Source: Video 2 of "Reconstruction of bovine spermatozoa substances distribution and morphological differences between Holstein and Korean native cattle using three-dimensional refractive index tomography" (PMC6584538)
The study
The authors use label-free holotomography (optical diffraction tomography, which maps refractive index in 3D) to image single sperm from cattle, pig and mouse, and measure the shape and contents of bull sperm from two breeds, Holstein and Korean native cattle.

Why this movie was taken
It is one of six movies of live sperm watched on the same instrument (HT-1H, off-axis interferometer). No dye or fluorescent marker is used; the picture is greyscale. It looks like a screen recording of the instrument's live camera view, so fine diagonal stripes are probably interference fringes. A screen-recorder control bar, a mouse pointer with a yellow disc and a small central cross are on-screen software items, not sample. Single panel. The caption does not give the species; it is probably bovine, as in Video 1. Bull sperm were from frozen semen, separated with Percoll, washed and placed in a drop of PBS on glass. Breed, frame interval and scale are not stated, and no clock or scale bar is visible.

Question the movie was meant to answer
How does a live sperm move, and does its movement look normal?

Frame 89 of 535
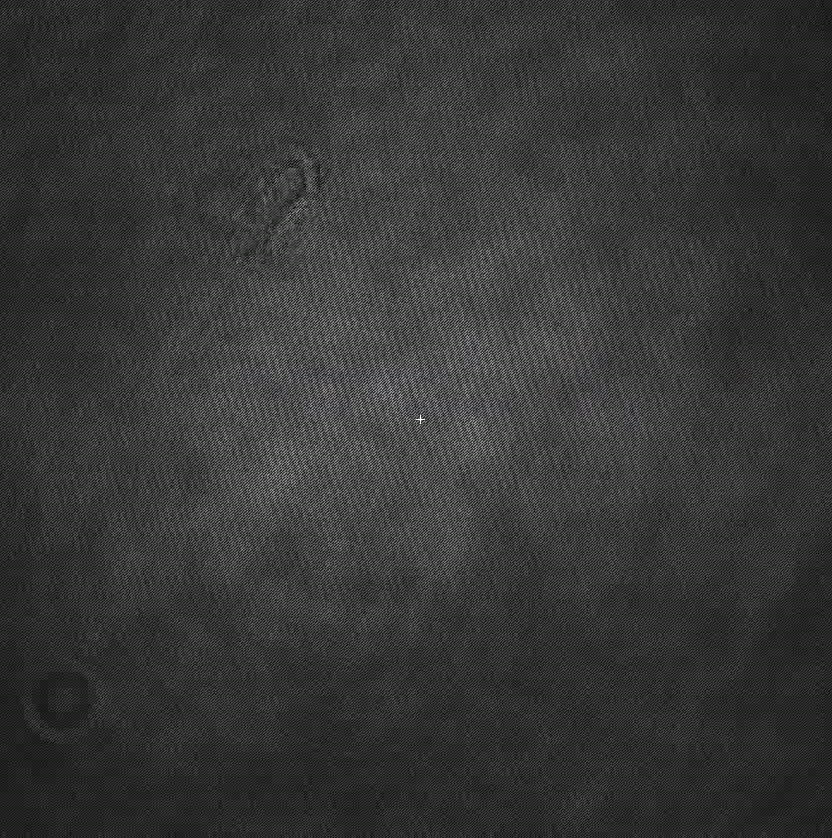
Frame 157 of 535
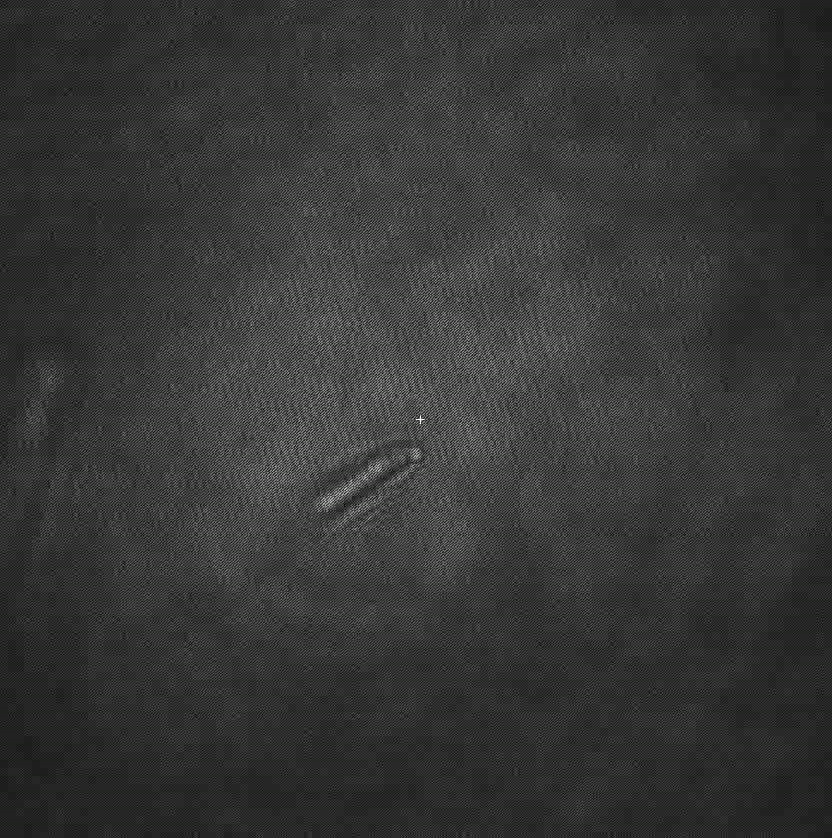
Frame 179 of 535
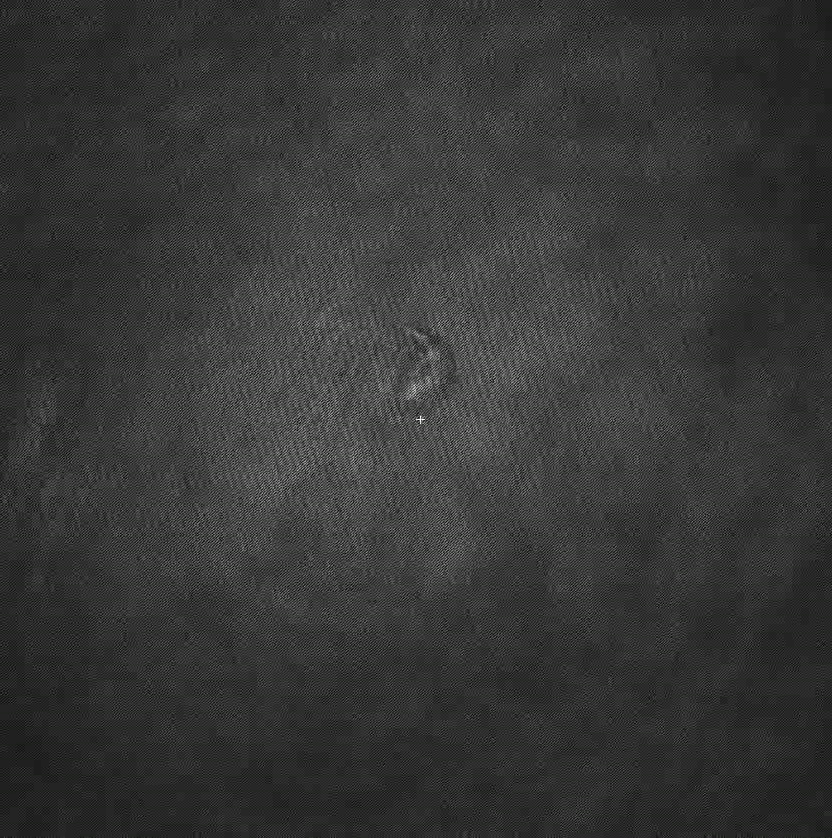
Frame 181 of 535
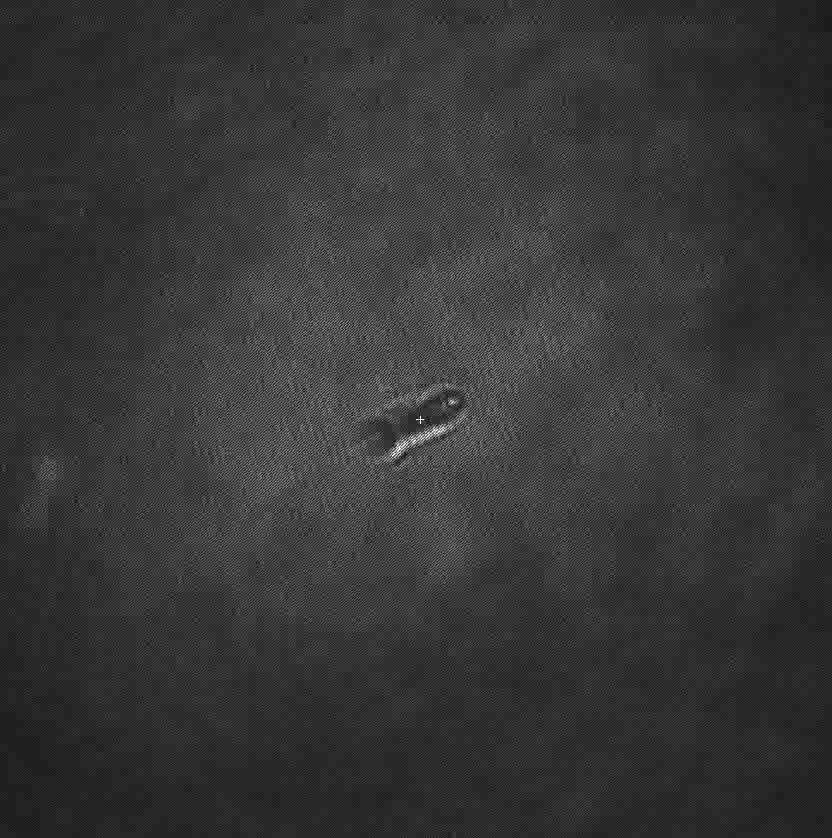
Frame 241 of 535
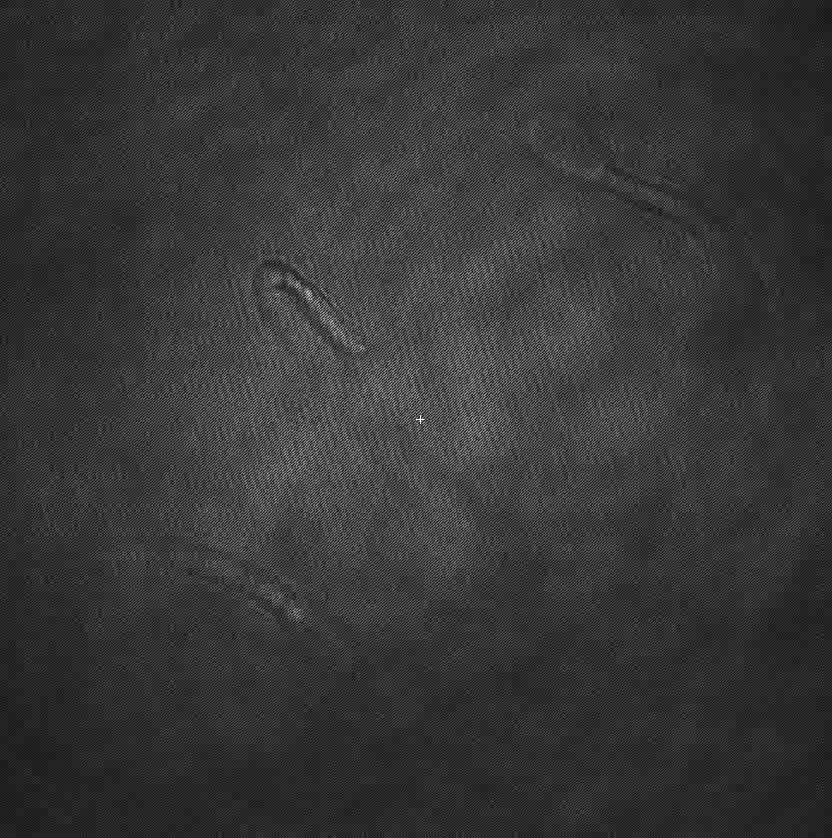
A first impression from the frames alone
A hairpin-folded sperm swims persistently with the bend in front and the head carried backward. Seen: the same closed end leads in clear views such as 62, 77, 157, 229, 241, 275, 336, 397 and 458, and the cell gains several head lengths on passive rings. Established from other work: midpiece reflex is a known bull sperm defect, and hairpin sperm of ODF4-deficient mice swim with a still midpiece and a beating principal piece (PMC9941515). Inference: the flagellum behind the fold still makes enough thrust although the base that normally anchors it to the head is doubled back. This separates motility from normal form in one living cell, which a simple motile/immotile count would miss.

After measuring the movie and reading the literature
A folded bull sperm swims with bend foremost
In two stretches of one movie, a live, probably bull, sperm whose tail is doubled back near the head travelled bend first, with the head carried behind, along a zigzag path.

What is missing comes first. Bend-first travel was measured for one cell in two windows, 122 frames in all; the stretch between them was not tracked, so 'persistent' is untested. Which limb beats, and what caused the fold, cannot be tested on this file. Marks were placed by hand on chosen clear views.

A sperm normally swims head first, pushed by waves passing down the tail. This cell is built differently. Its flagellum turns back a short way behind the head, so the head lies beside the tail and the bend forms the front. With the static background removed, views 26, 52, 229 and 458 show a paddle-shaped head, a thin neck, a turn of about 180 degrees and one tail running back past the head. Other views, such as 68 and 420, are wider or curled, so the fold angle may vary or be seen in projection. The bend lies, by eye, 0.7-0.9 head lengths from the head base, within the midpiece on the paper's lengths.

The cell travels. Relative to fixed rings it gained 284 px rightward in frames 52-102 and 519 px leftward in 446-518, about four and seven head lengths. Ten of ten steps had a component toward the bend, but two were weakly aligned (cosine 0.19 and 0.58), and one of these uses a poor ring match. Heading swung by 72-123 degrees in nine of ten steps and returned to the same side after 22-28 frames; the last views fit less well. A rolling, helical path is my inference.

The limb beyond the fold probably pushes, because it always trails in the clear views, but no beat was measured.

A clearly folded cell also appears in Video 3. There it mostly turned near a fixed particle in the early frames checked, which speaks against travel being a general rule for folded cells. Video 6 has a probable looser bend. I saw no fold in sampled frames of the other three movies. Travel is therefore shown in one of two clearly folded cells.

The source paper half-reports the event: its list calls the second movie 'Distorted and rotary movement of abnormal sperm'. I found no mention of fold, leading bend or path in the passages read, Fig. 1 or the supplement text; Figs 2-8 were not opened.

The kind is known. Mouse sperm lacking ODF4 have hairpin flagella and progress backward, and distal midpiece reflex is a common bull defect. What remains new is one probable bull cell with its path measured. It is real but of modest interest.

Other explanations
1. Head at the leading end, tail thrown sideways: against it, views 26, 52, 229, 458 show the head at the free trailing end. About 4%.
2. Two overlapping sperm: against it are one head, one tail and the same hairpin through many rotations; MOESM6, two stuck heads, looks different. About 3%.
3. Flow or stage drift: rejected by ring tracking and opposite net directions; different flow at the cell's depth is not formally excluded. About 3%.
4. Transient active bend rather than fixed fold: a hairpin or a curled form of it is seen in the clear views from 22-102, 111-264 and 397-470, but 68, 420 and 432 are C-shaped or curled, so the angle is not constant. About 10%.
5. Origin (epididymal or maturation defect versus thaw, cold or hypotonic change; frozen semen washed into PBS): cannot be decided.
6. Thrust from the proximal midpiece rather than the distal tail: not excluded, about 20%.

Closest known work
PMC9941515 (opened, passages), the nearest: Odf4-null mouse sperm have a hairpin flagellum, immotile midpiece, motile principal piece and progress backward; hairpins 6.3% in controls, 92.3% in nulls. Same: hairpin and head-backward progress. Differs: mouse knockout with a large cytoplasmic droplet around the annulus; here probably bull, frozen-thawed, no droplet resolved, bend apparently mid-midpiece. Left as new: one probable bull cell with its travel and zigzag measured.
PMC12371937 (opened, passages): distal midpiece reflex, mean 3.14% in Brahman bulls; morphology, no swimming tracks in the passages read.
PMC6199306 (not opened; abstract start): 3D holographic tracking of bovine sperm, X/Y-sorted, not folded cells.
That bull reflex sperm swim backward is standard andrology as I recall it; not verified here.

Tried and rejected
Frame-difference scan: 35 near-identical pairs and many compression or stage jumps, so no beat frequency or speed was computed. Raw brightened crops were too noisy for tail shape; background subtraction solved this. Many views in 284-330 and 472-512 are block-smeared, and head-apex length falls from 146 to 85 px over 446-518, so late marks are less reliable. Beating could not be measured. Searches on reflex bull sperm motility gave no folded-bull swimming track in the titles and abstracts shown.

